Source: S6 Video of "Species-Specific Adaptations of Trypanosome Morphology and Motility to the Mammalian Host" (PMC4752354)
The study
The authors use high-speed microscopy to study how four livestock-infecting African trypanosomes, single-celled parasites driven by a flagellum attached along the cell body, swim in blood and in other surroundings.

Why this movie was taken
It belongs to a test of different host bloods. Parasites grown in mice (T. vivax IL2136, T. brucei ILTat 1.4, T. evansi KETRI 2479, T. congolense IL1180) were purified and mixed with undiluted fresh blood, then filmed without fluorescent labels among the blood cells. Twelve panels: columns are species (vivax, brucei, evansi, congolense, left to right), rows are blood source (rat, rabbit, cow, top to bottom). Coloured lines are tracks of selected cells added with MTrackJ: green = persistent swimmer (no tumbling phase in a 16 s recording), yellow = intermediate (at least one tumbling phase, 2 s or longer within a 25 µm circle), red = tumbler (stays within such a circle throughout). Filmed at 500 frames per second; playback speed not stated, no clock. Scale bars 10 µm. A media-player control bar covers part of one panel (left column, middle row) in the last frame; it is not data.

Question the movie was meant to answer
How do cells of each species move in blood from each host, and does the blood source affect their movement?

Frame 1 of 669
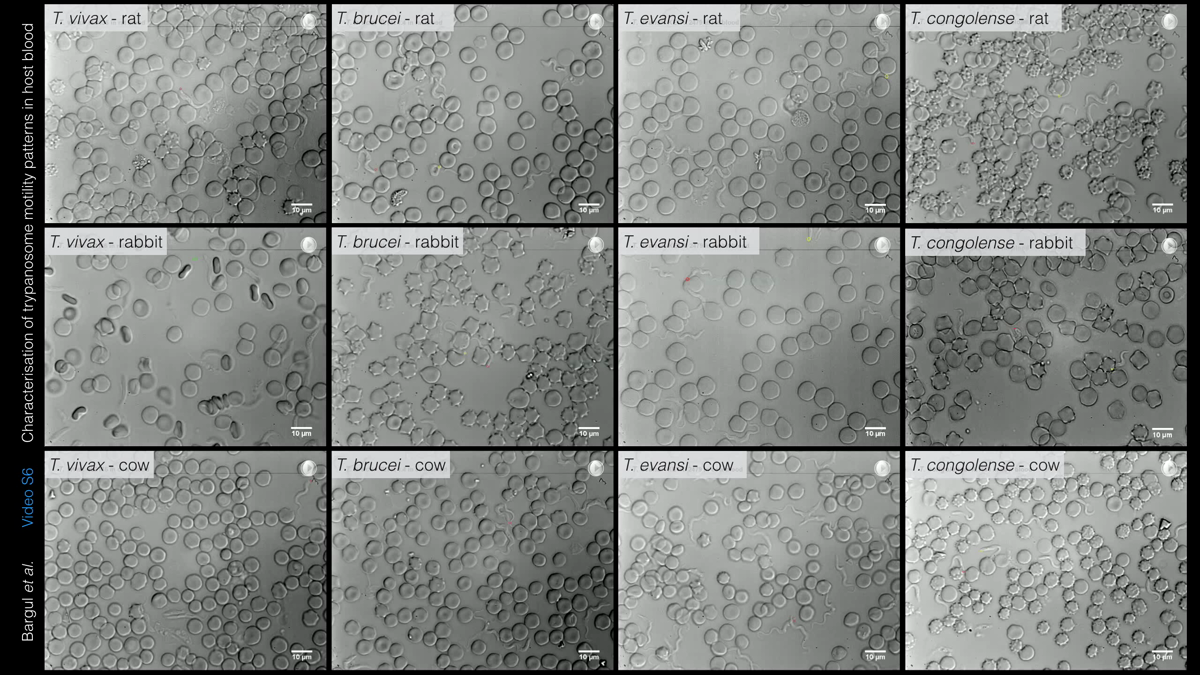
Each panel pairs a flagellate parasite with a crowd of host red cells, and the experiment asks whether the host's blood changes how the parasite swims. From other work, a trypanosome's flagellum leaves the flagellar pocket near the posterior end and runs attached along the body. Dynein-driven bending waves travelling from tip to base deform the whole cell and carry it forward, flagellum tip first, while reversed or irregular beating lets it tumble and reorient. Red cells are both obstacles and surfaces to push against, so cell spacing, plasma viscosity and adhesion could all matter, as could species differences in body shape and beat.

At the start, trypanosomes lie as thin, translucent, wavy bodies between far more numerous red cells, and the tracks are only starting points, so no swimming mode can yet be judged. The blood itself already differs. Cow red cells are small and closely spaced, while in the T. vivax–rabbit sample they are sparse, with many discs on edge and one short stack. Many red cells are spiky echinocytes in T. brucei–rabbit and T. congolense–rat, but smooth in T. evansi–rabbit. Crenation therefore varies even within one host, probably reflecting sample handling or local chemistry, and could confound a simple host comparison.

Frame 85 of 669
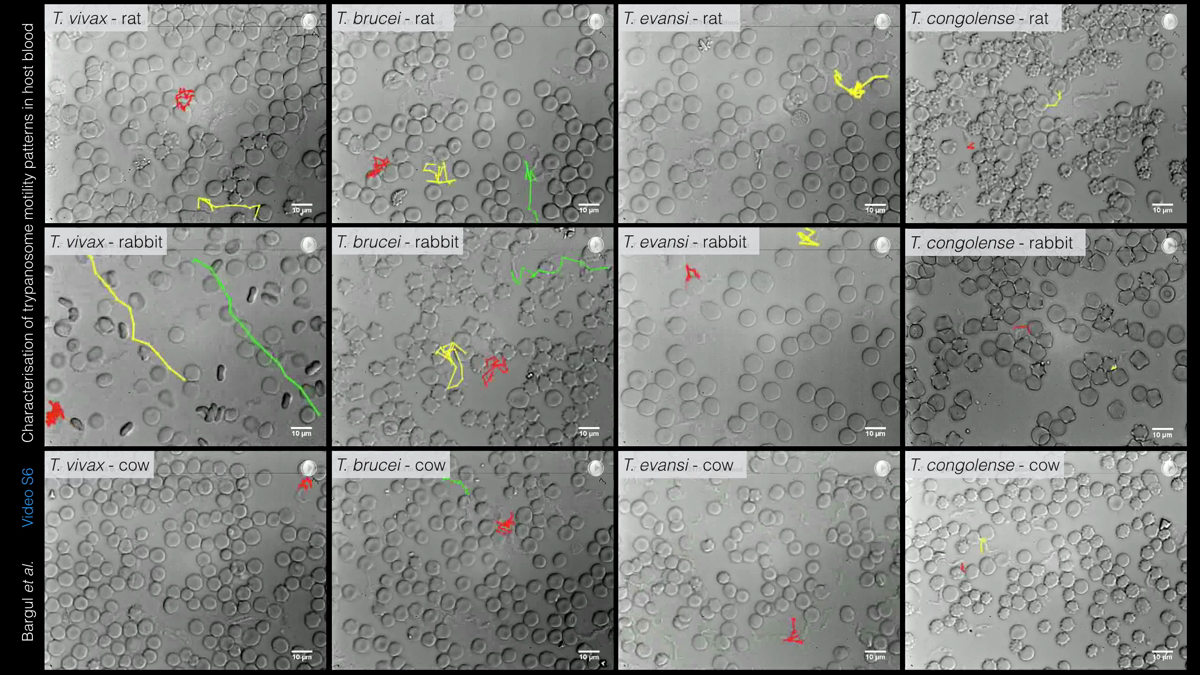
The parasites separate into different swimming modes even within one blood sample, so host blood alone cannot set the mode. In rabbit blood, a persistent T. vivax travels about 100 µm on a nearly straight path through widely spaced red cells, covering most of it in the first half of the interval. A tumbler in the same panel stays in a tight knot, while an intermediate cell later makes a long, bent run. Probably the persistent swimmer sustains tip-to-base waves, whereas the tumbler's beat keeps reversing or losing coordination; the beats themselves are not resolved here.

T. brucei in rabbit blood instead makes a crooked persistent run and two folded tracks among crenated cells. In rat blood, the tracked T. evansi runs inward and then turns repeatedly in a small area, showing that one cell can switch behaviour. T. congolense has moved only short distances, but its tracks began late, so slow swimming is not yet established. Sparse red cells may help T. vivax run straight; a species-specific beat could too.

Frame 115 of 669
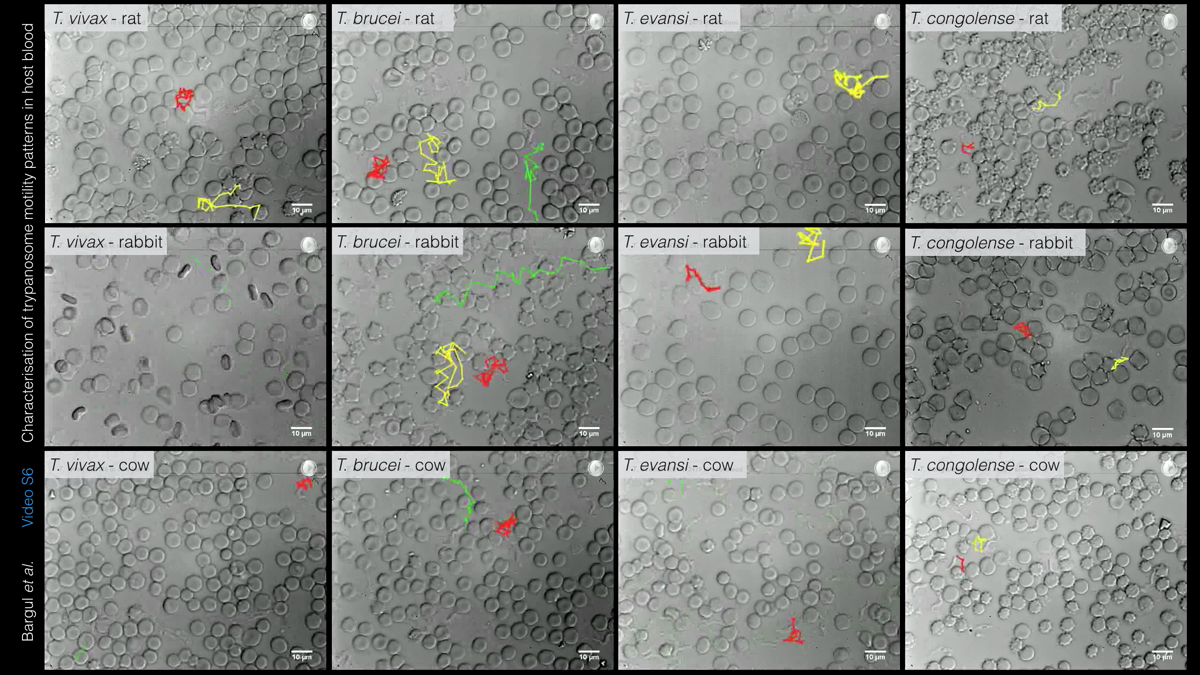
T. vivax can switch from running to tumbling within one blood sample, so a mode is a passing state of a cell rather than something its surroundings fix. In rabbit blood, the intermediate cell ends its long run beside a stack of red cells and then folds its path into a small knot. In denser rat blood, another intermediate T. vivax makes a compact cluster of turns after its run, then leaves along a new line. The flagellar wave is probably reversing or losing coordination, which would reorient the cell. Contact with the stack could have triggered the first switch, but a spontaneous one fits equally well. This weakens my idea that sparse red cells keep T. vivax straight.

T. brucei extends its persistent run in rabbit blood as a zigzag, still advancing among crenated cells. T. congolense has covered only short, folded paths. The T. vivax–rabbit recording then restarts while the others continue, so speeds cannot safely be compared between panels.

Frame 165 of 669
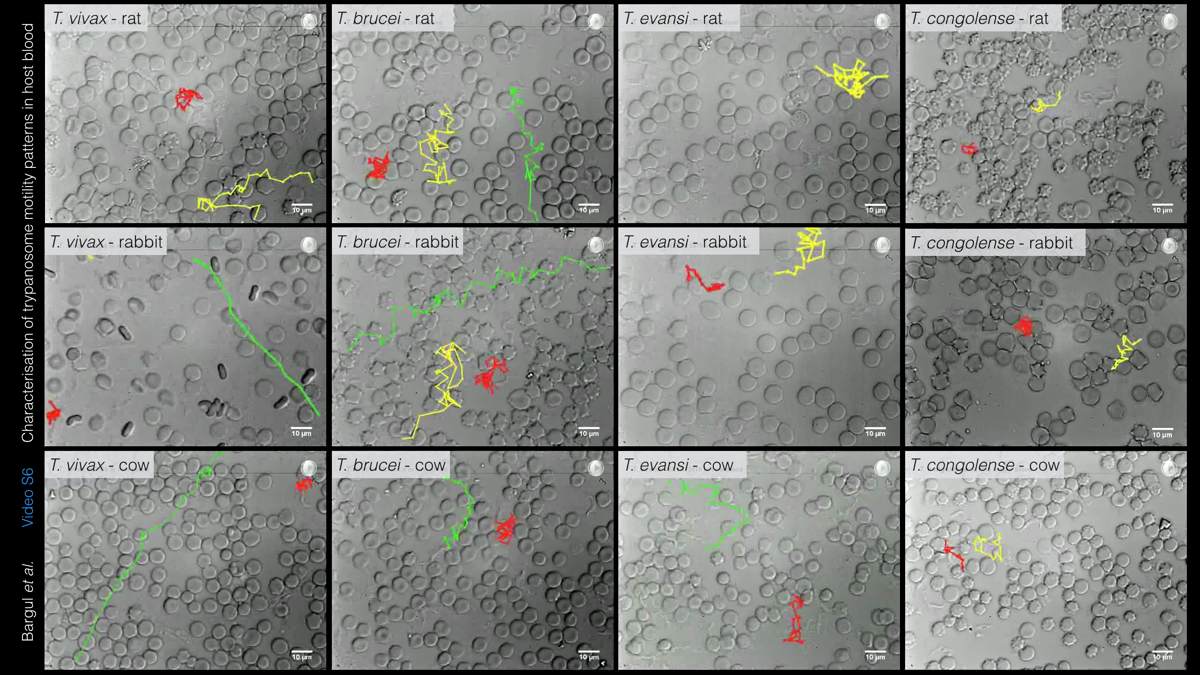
T. vivax can hold a nearly straight run even through crowded blood. In cow blood, a persistent swimmer crosses about 125 µm, from one edge of the view to another, between closely packed red cells with only slight bends, which further undercuts the idea that it needs sparse cells. Its flagellar wave probably stays coordinated while its slender body threads the gaps, though neither is resolved here. The straight run in rabbit blood is the earlier recording replaying, so it adds no second example.

Tumbling also proves reversible. In rat blood, the intermediate T. vivax runs on about 35 µm beyond its cluster of turns. In rabbit blood, the intermediate T. brucei leaves its folded path on a run of about 25 µm past crenated cells; its track then stops close to the edge of the view, so it has probably swum out rather than slowed. The persistent cell nearby turns almost at a right angle but keeps advancing, perhaps deflected by red cells or by a brief beat reversal. T. evansi in cow blood likewise turns sharply between runs, so persistent swimming need not be straight, and in rat blood it has just begun to leave its knot. T. congolense still extends only short, crooked paths in all three bloods, which favours a species contribution over a purely host one, although few cells are tracked.

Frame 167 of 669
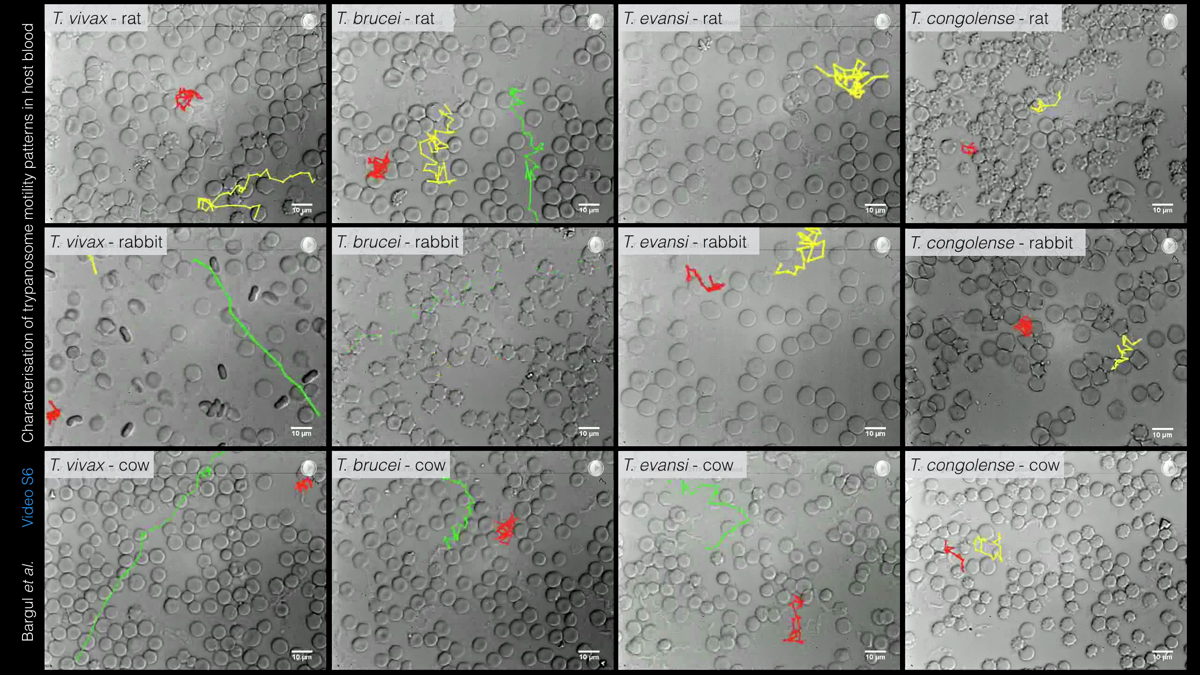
No new swimming behaviour appears here. The T. brucei-rabbit recording has reached its end and restarted, so its tracks vanish because of the loop; the cells have not stopped or left.

The finished recording does show how differently T. brucei cells behave in the same blood. The persistent swimmer made roughly 130 µm of net progress despite its zigzags, the intermediate cell ended about 50 µm from the far end of its folded path, and the tumbler stayed within about 20 µm. Many crenated red cells lie in nearly the same places at the end and after the restart, which argues against bulk flow carrying the parasites, although stale compressed pixels could hide small shifts. The displacement is therefore probably active flagellar propulsion, with cells differing in how often their beat reverses or loses coordination. Shared plasma and crenation alone cannot explain that spread, though local contacts with red cells might contribute.

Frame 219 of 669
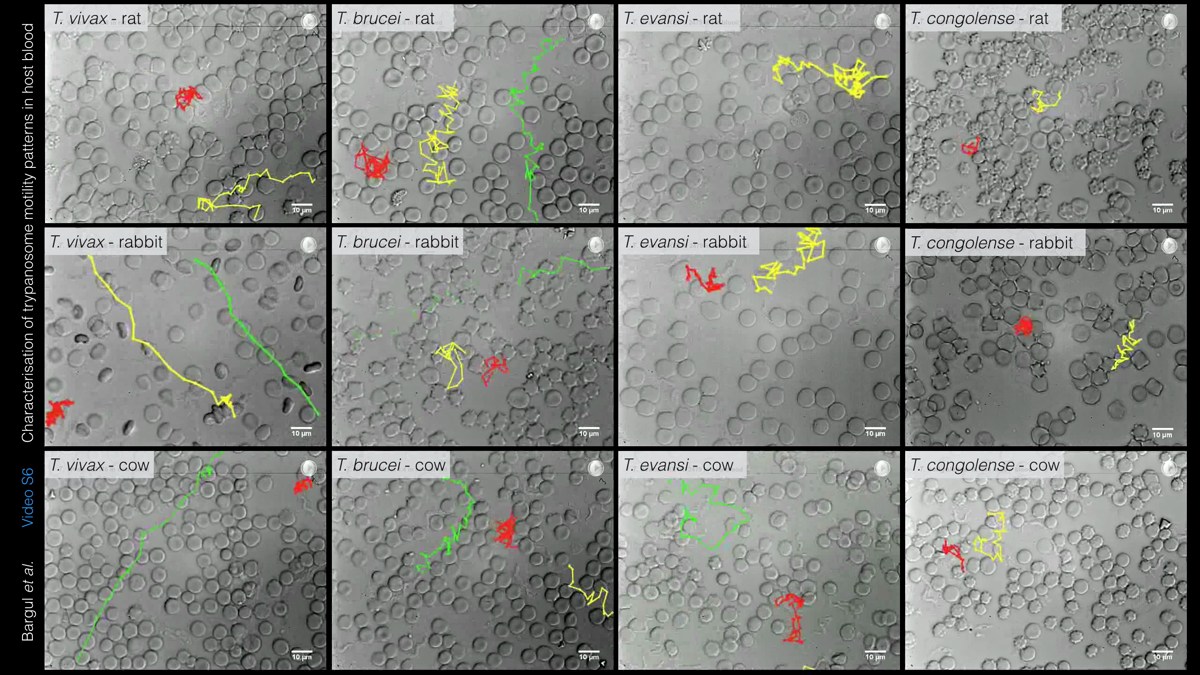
T. evansi now shows that tumbling is reversible in it too. In rat blood, the intermediate cell, having just broken out of its dense knot of turns, zigzags on for about 15-20 µm between red cells early in the interval, makes several small turns in one place and then bends onto a new line. The run probably reflects a return to one sustained wave direction. That need not be tip to base: companion recordings of this study include T. evansi swimming persistently backward, and the beat is unresolved here. In cow blood, the persistent T. evansi bends back toward an earlier part of its path, so swimming without tumbling need not carry a cell far.

T. brucei in rat blood keeps its modes apart: the persistent cell adds roughly 30 µm, while the tumbler makes a short sally and returns close to its knot. The tumbler's flagellum is therefore probably still driving it, but without sustained direction. In cow blood, an intermediate T. brucei enters and zigzags. T. congolense adds little in any blood, again favouring a species contribution. The renewed T. vivax and T. brucei tracks in rabbit blood are replays, so they add no evidence.

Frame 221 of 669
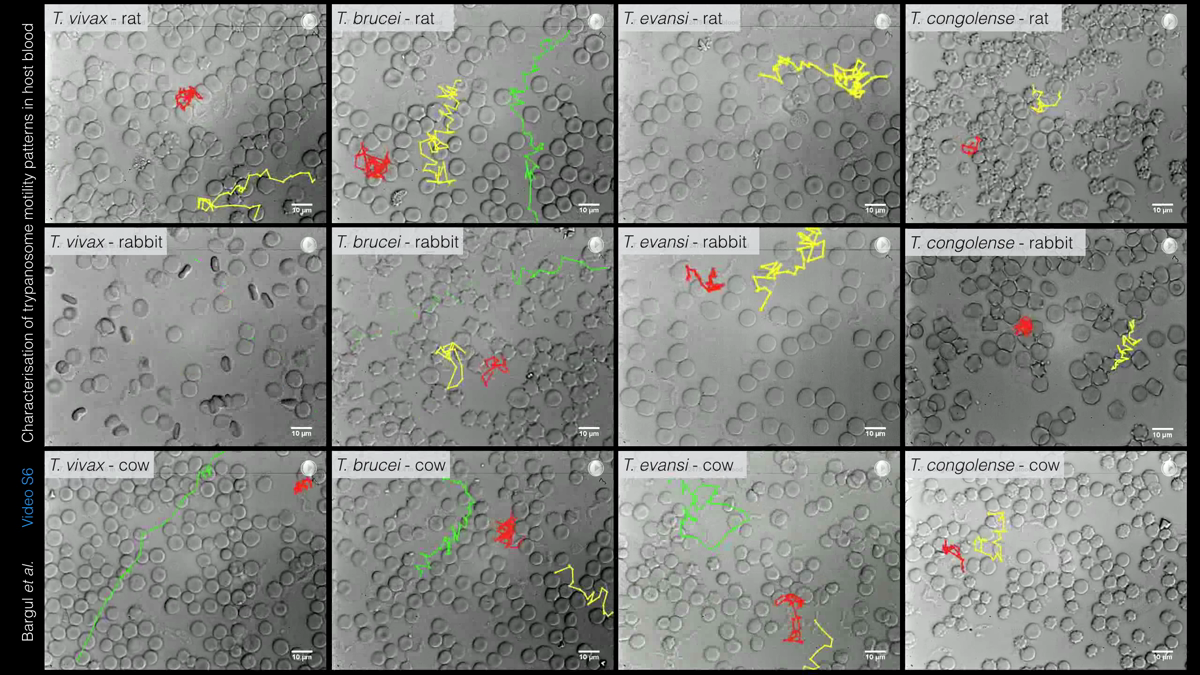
No cell changes its swimming here: the T. vivax-rabbit recording loops again, so its tracks vanish while the parasites neither stop nor leave.

The seam compares the end of that sample with its start. Several rabbit red cells lie in nearly the same places, but others, including many on edge, have shifted or turned. This patchy rearrangement argues against uniform flow having carried two T. vivax about 95-100 µm on roughly parallel paths, especially as the tumbler stayed local in the same blood. Active flagellar propulsion is therefore the likelier cause. Swimming parasites may have nudged some red cells aside, but settling, local currents or spontaneous tumbling of loose cells could also move them. Red cells here are partly movable obstacles rather than a fixed lattice.

In cow blood, an intermediate T. evansi track about 25 µm long appears almost at once, probably through delayed image refresh, so its timing says nothing about speed.

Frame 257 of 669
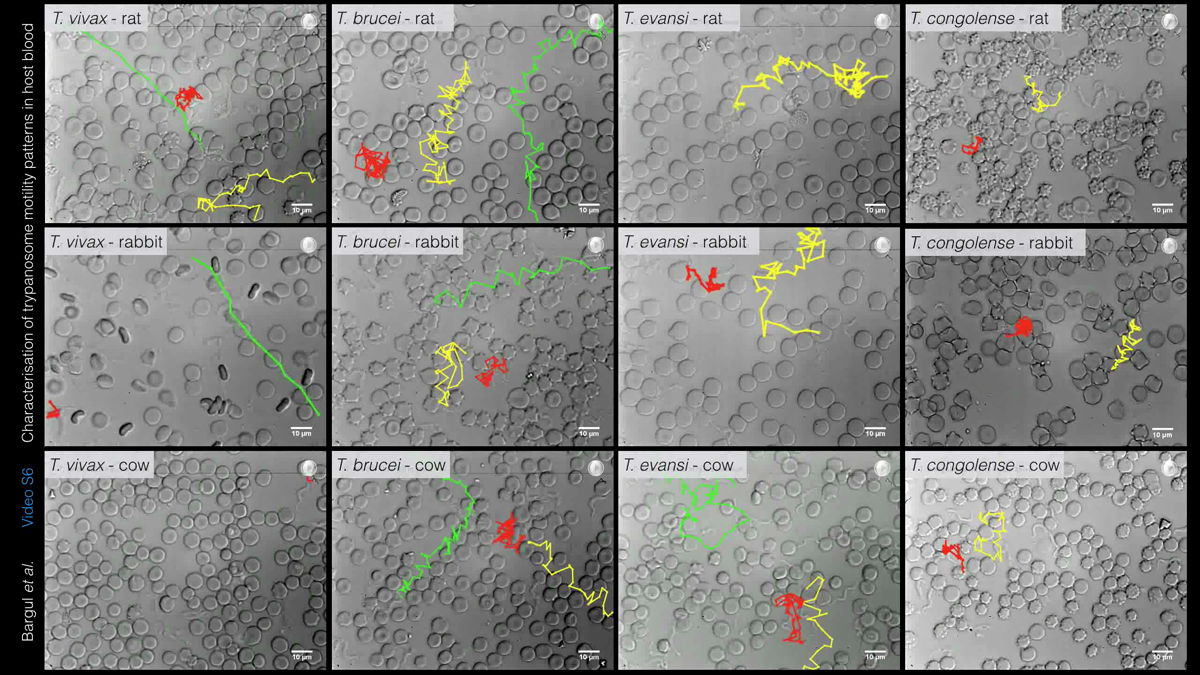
T. vivax now runs straight in rat blood too, so some of its cells have made long, nearly straight runs in all three bloods, despite very different red-cell spacing. A persistent swimmer enters and covers roughly 80 µm, passing close beside the tumbler, which stays in its knot. Sharing one small patch of blood, the two probably differ in how steadily the flagellum sustains tip-to-base waves. A tumbler stuck to glass or damaged by purification would look the same, since the beat is unresolved.

The intermediate T. evansi in rabbit blood turns almost at a right angle and runs about 25 µm before slowing, while the one in rat blood adds about 20 µm. In cow blood, the intermediate T. brucei zigzags up beside a tumbler that stays local, the same contrast as in T. vivax. T. congolense still barely advances. T. vivax in cow blood loses its tracks to a loop, and its rabbit run is a replay.

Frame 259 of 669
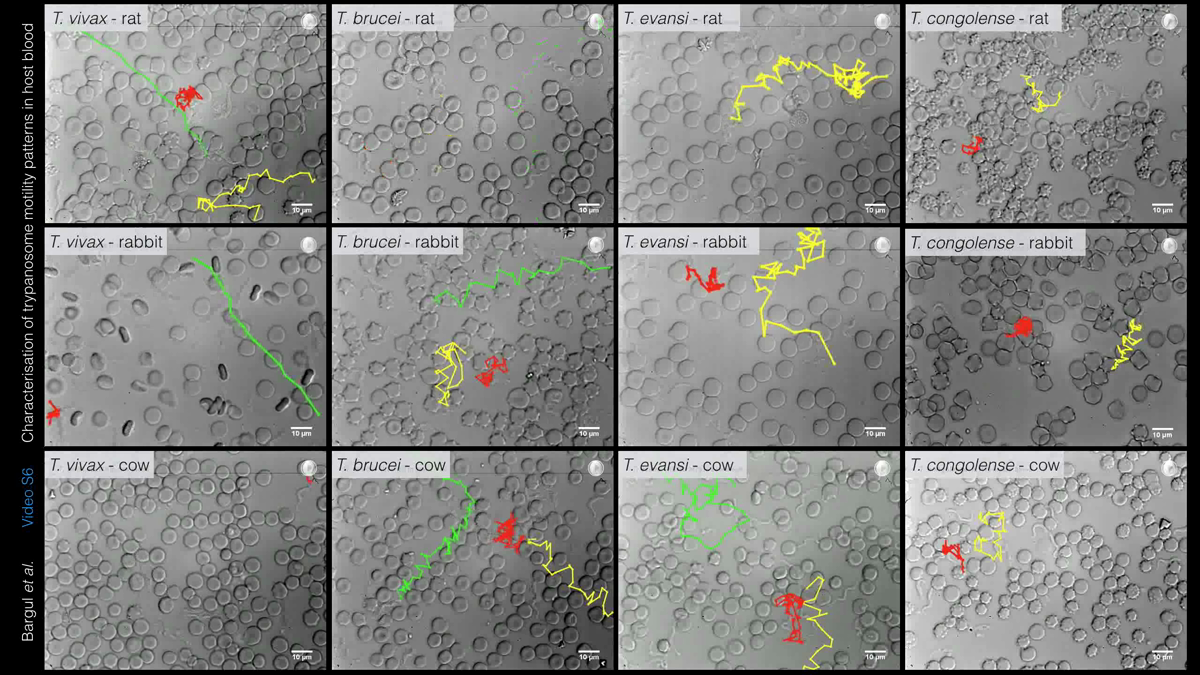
T. brucei in rat blood makes no new switch here: its recording loops, so the fading tracks are leftovers and no cell has stopped. The finished sample repeats the spread seen in rabbit blood. The persistent cell made about 100 µm of net progress on a zigzag path, the intermediate spanned about 60 µm, and the tumbler stayed within about 20 µm. Rat red cells here are mostly smooth, so crenation is not needed for these modes, although tracks chosen to represent each mode cannot show how common it is.

Across the loop seam, some red cells and a debris particle nearly match, while others have regrouped, especially where the persistent cell swam. Passing trypanosomes may have pushed them aside, but local drift could do the same.

The intermediate T. evansi in rabbit blood adds a leg of about 15 µm after another sharp turn, probably resuming coordinated beating. Delayed image refresh may exaggerate its suddenness.

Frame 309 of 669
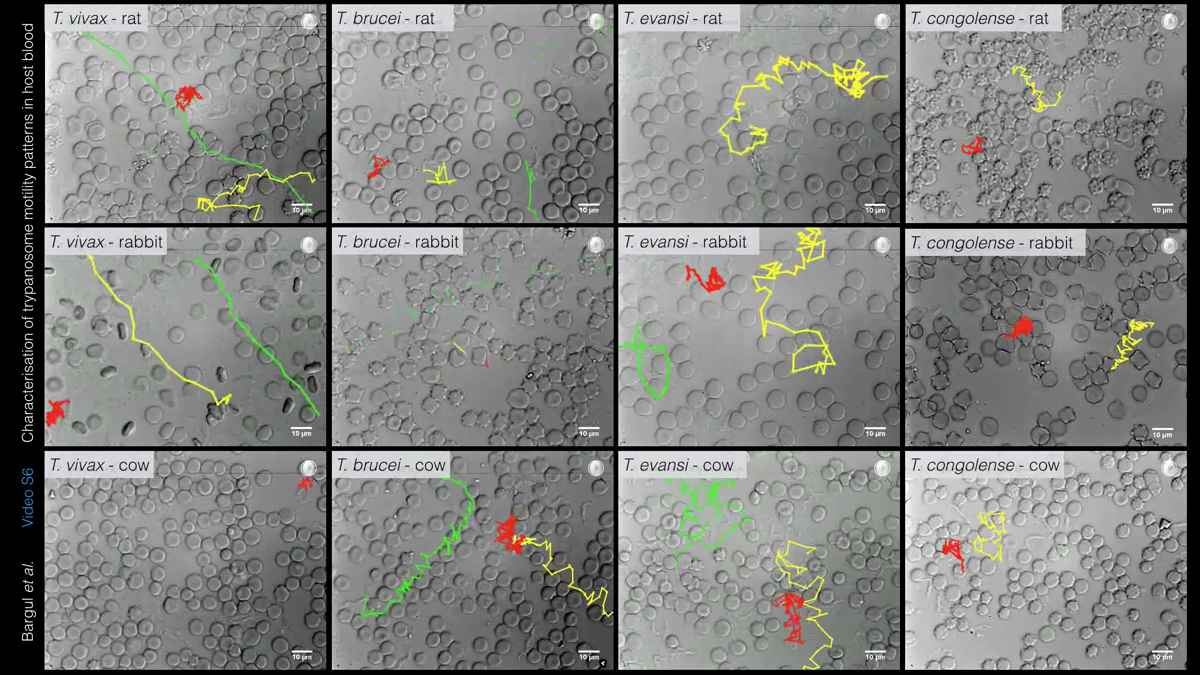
T. evansi now swims persistently in rabbit blood, but its path curves back on itself. A persistent cell enters, makes a closed loop roughly 16 by 26 µm around a pair of red cells, crosses its own entry path and heads off on the other side. The intermediate cell doubles back too, closes a box-shaped loop and then makes only small turns. The rat-blood intermediate hooks round, and the cow-blood intermediate turns back beyond the tumbler. Curving routes thus occur in all three bloods, suggesting a species contribution. The cell may be following the outlines of red cells; an asymmetric beat, brief reversals or rolling along the glass would also curve its path.

T. vivax in rat blood makes a broader search: its persistent cell adds about 60 µm in the first two-thirds of the interval, bending twice and crossing the intermediate's path among crowded red cells.

T. brucei in cow blood switches from running to local turning. After zigzagging about 50 µm, the intermediate cell now shuffles only about 10 µm, into the edge of the tumbler's patch; meeting that cell or nearby red cells may have prompted the switch, or it may be chance. The persistent cell adds a turned leg of about 20 µm. T. congolense barely advances. The renewed T. brucei (rat, rabbit) and T. vivax (rabbit, cow) tracks are replays.

